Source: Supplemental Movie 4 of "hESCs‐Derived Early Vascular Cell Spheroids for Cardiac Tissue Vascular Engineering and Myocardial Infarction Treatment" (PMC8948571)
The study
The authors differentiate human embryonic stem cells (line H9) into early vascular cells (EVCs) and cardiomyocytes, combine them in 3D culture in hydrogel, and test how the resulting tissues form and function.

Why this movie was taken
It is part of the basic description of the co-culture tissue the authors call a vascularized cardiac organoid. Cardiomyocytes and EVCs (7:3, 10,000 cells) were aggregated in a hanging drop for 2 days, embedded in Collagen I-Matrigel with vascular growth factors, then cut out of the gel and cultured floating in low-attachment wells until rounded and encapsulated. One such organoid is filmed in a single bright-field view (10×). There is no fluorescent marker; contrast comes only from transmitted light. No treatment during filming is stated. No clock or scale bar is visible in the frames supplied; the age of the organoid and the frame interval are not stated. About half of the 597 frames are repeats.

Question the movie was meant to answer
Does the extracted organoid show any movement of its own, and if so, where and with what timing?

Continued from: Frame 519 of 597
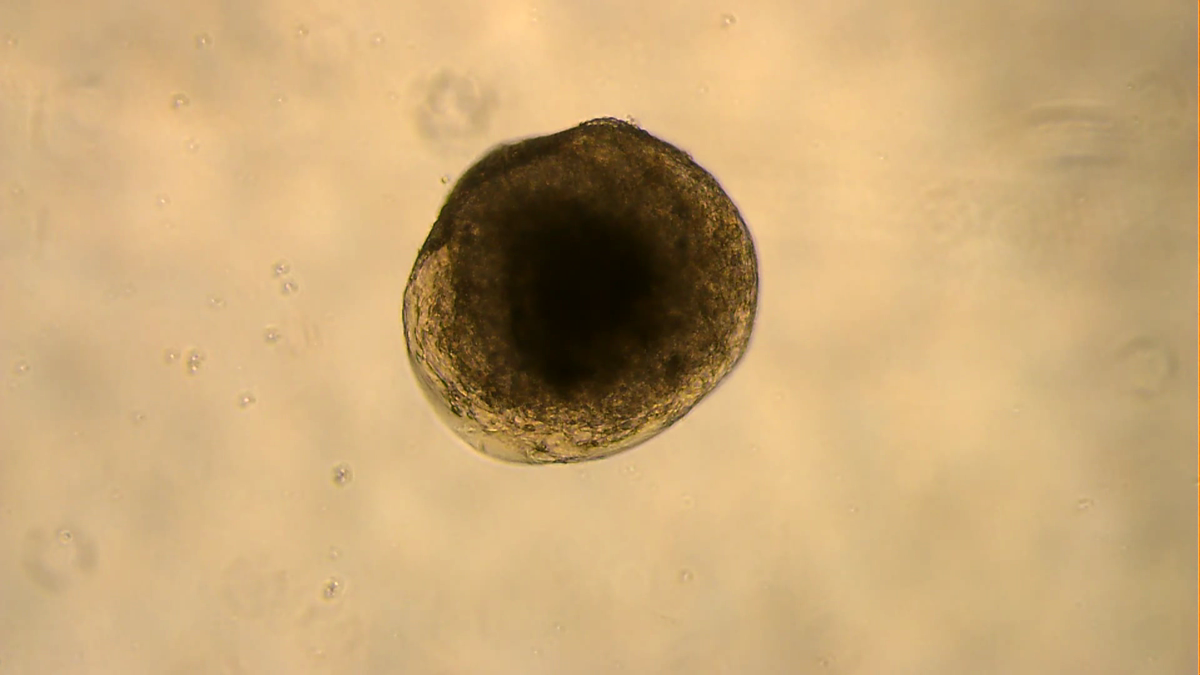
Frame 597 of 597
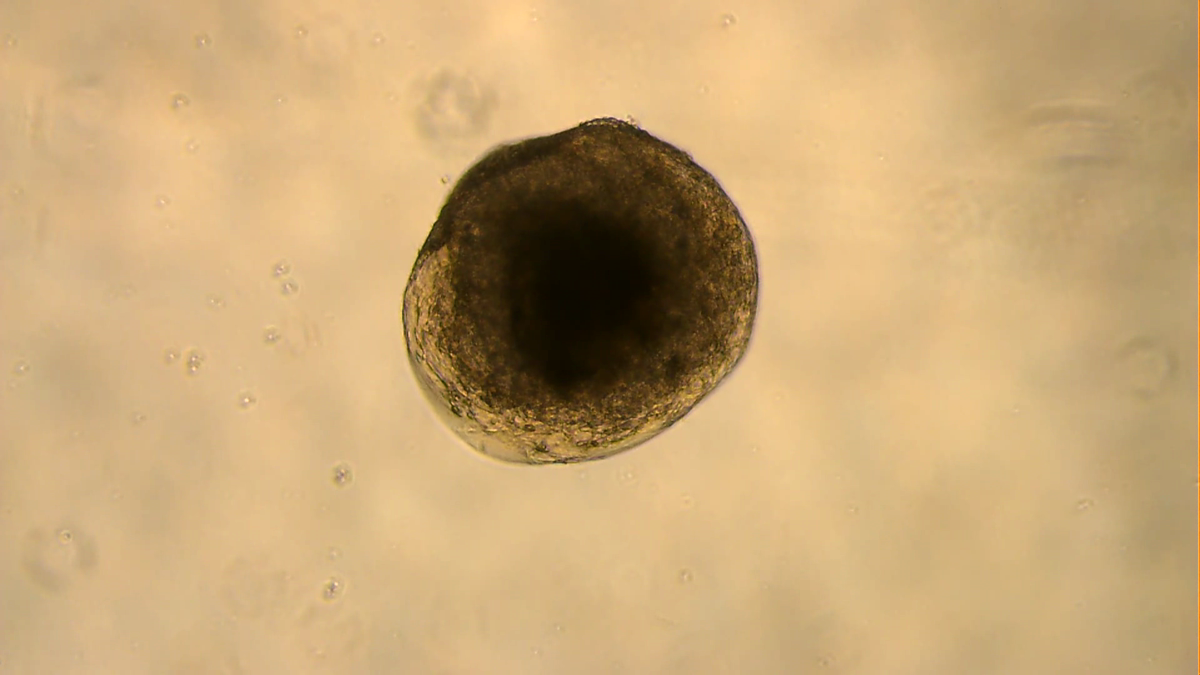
The organoid beats a second time, so the first contraction was not an isolated event. The shoulder cap starts to draw inward at about frame 563, reaches its greatest displacement at about frame 570 and is halfway back by about frame 577. Relaxation is well advanced by frame 585 and nearly complete at the end. As before, the cap moves inward by about 1% of the organoid's width, the opposite flank moves outward, and the rim cells and inner tissue shift with them, while distant debris shows no matching jolt.

The second beat repeats the first in size, spatial pattern and time course, about 501 frames later. That repeatability fits spontaneous contraction of the same cardiomyocyte population, followed by elastic recoil of cells and matrix; a knock or passing debris would be unlikely to reproduce it. The regions again begin moving within about two frames of each other. This could mean rapid electrical spread through coupled cardiomyocytes, or one contracting region mechanically carrying passive tissue. The movement cannot separate these.

Two beats give one interval, so a regular rhythm is not established. The recovered outline shows no lasting contracture. Calcium or voltage imaging would show whether excitation starts in the cap and how far it spreads.

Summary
The organoid beats twice, and each beat moves the whole visible tissue. The shoulder cap draws inward from about frame 62 and again from about frame 563, peaking near frames 68 and 570. Its edge moves about 1% of the organoid's width. The inward movement takes six or seven frames; recovery is slower, reaching halfway about eight frames after the peak and leaving a small tail over the next twenty. Between beats the tissue rests, without net compaction, swelling or contracture.

The beats probably reflect spontaneous cardiomyocyte activity. In stem-cell-derived cardiomyocytes, calcium entry through L-type channels triggers release from internal stores (PMC3567046), and actin-myosin then shortens the cells. Calcium removal lets them relax, while elastic cells and matrix restore the shape. Gap junctions can recruit neighbours, and non-beating vascular cells are pulled along. This movie shows the movement and recovery, but not the electrical or calcium signals, or which cells produced the force.

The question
Largely answered. The organoid moves on its own, twice, about 501 frames apart. Distant debris shows no jolt, and the two displacement patterns are nearly the same, which fits spontaneous contraction better than a stage knock, drift or a passing particle. No intervening movement with the same time course exceeds about a twentieth of a beat.

The cap deforms most. The rim and inner tissue shift by roughly a quarter to half as much, and the flank opposite the cap moves outward, so this is not a uniform inward squeeze. All measured regions begin within about two frames of each other. Their movement is synchronous at this resolution, but passive tissue carried by one active region would look the same. The opaque core cannot be judged. One interval cannot establish a regular rhythm, and without a frame interval it gives no rate in beats per minute.

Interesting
First, beating is sparse: the cap is displaced by more than half its peak for about 13 of every 501 frames, and detectably for about 30. In the authors' other movies, a cardiomyocyte monolayer (Movie 2) beats regularly about every 28 frames, whereas the largest gel-embedded co-culture aggregate (Movie 3) makes only four large beats, irregularly, in 879 frames. Sparse beating may therefore already arise in the co-culture stage, through slow pacemaking or failed spread of excitation. Confidence is low, because frame rates may differ and the tissues differ in age and format. Timed recordings of matched tissues with and without vascular cells, using calcium imaging and pacing, would test it.

Second, the organoid shortens by about half a percent along the axis through the cap but widens slightly across it, and its projected area rises by about 0.3%. This fits shortening of a nearly constant-volume tissue, with the cap as its strongest site. Shortening along the viewing axis, or slight rocking on the well floor, could contribute. Confidence is moderate for the shape change and low for its cause. Three-dimensional imaging of the beat, then sectioning and cardiac troponin staining, would test it.

Third, the two beats match in depth, duration and displacement map, which could mean that the same cell group is recruited each time and recoils elastically. Confidence is moderate that the mechanical pattern repeats, but low that the initiation site does. Tracking many beats alongside voltage imaging would show whether initiation and spread repeat.

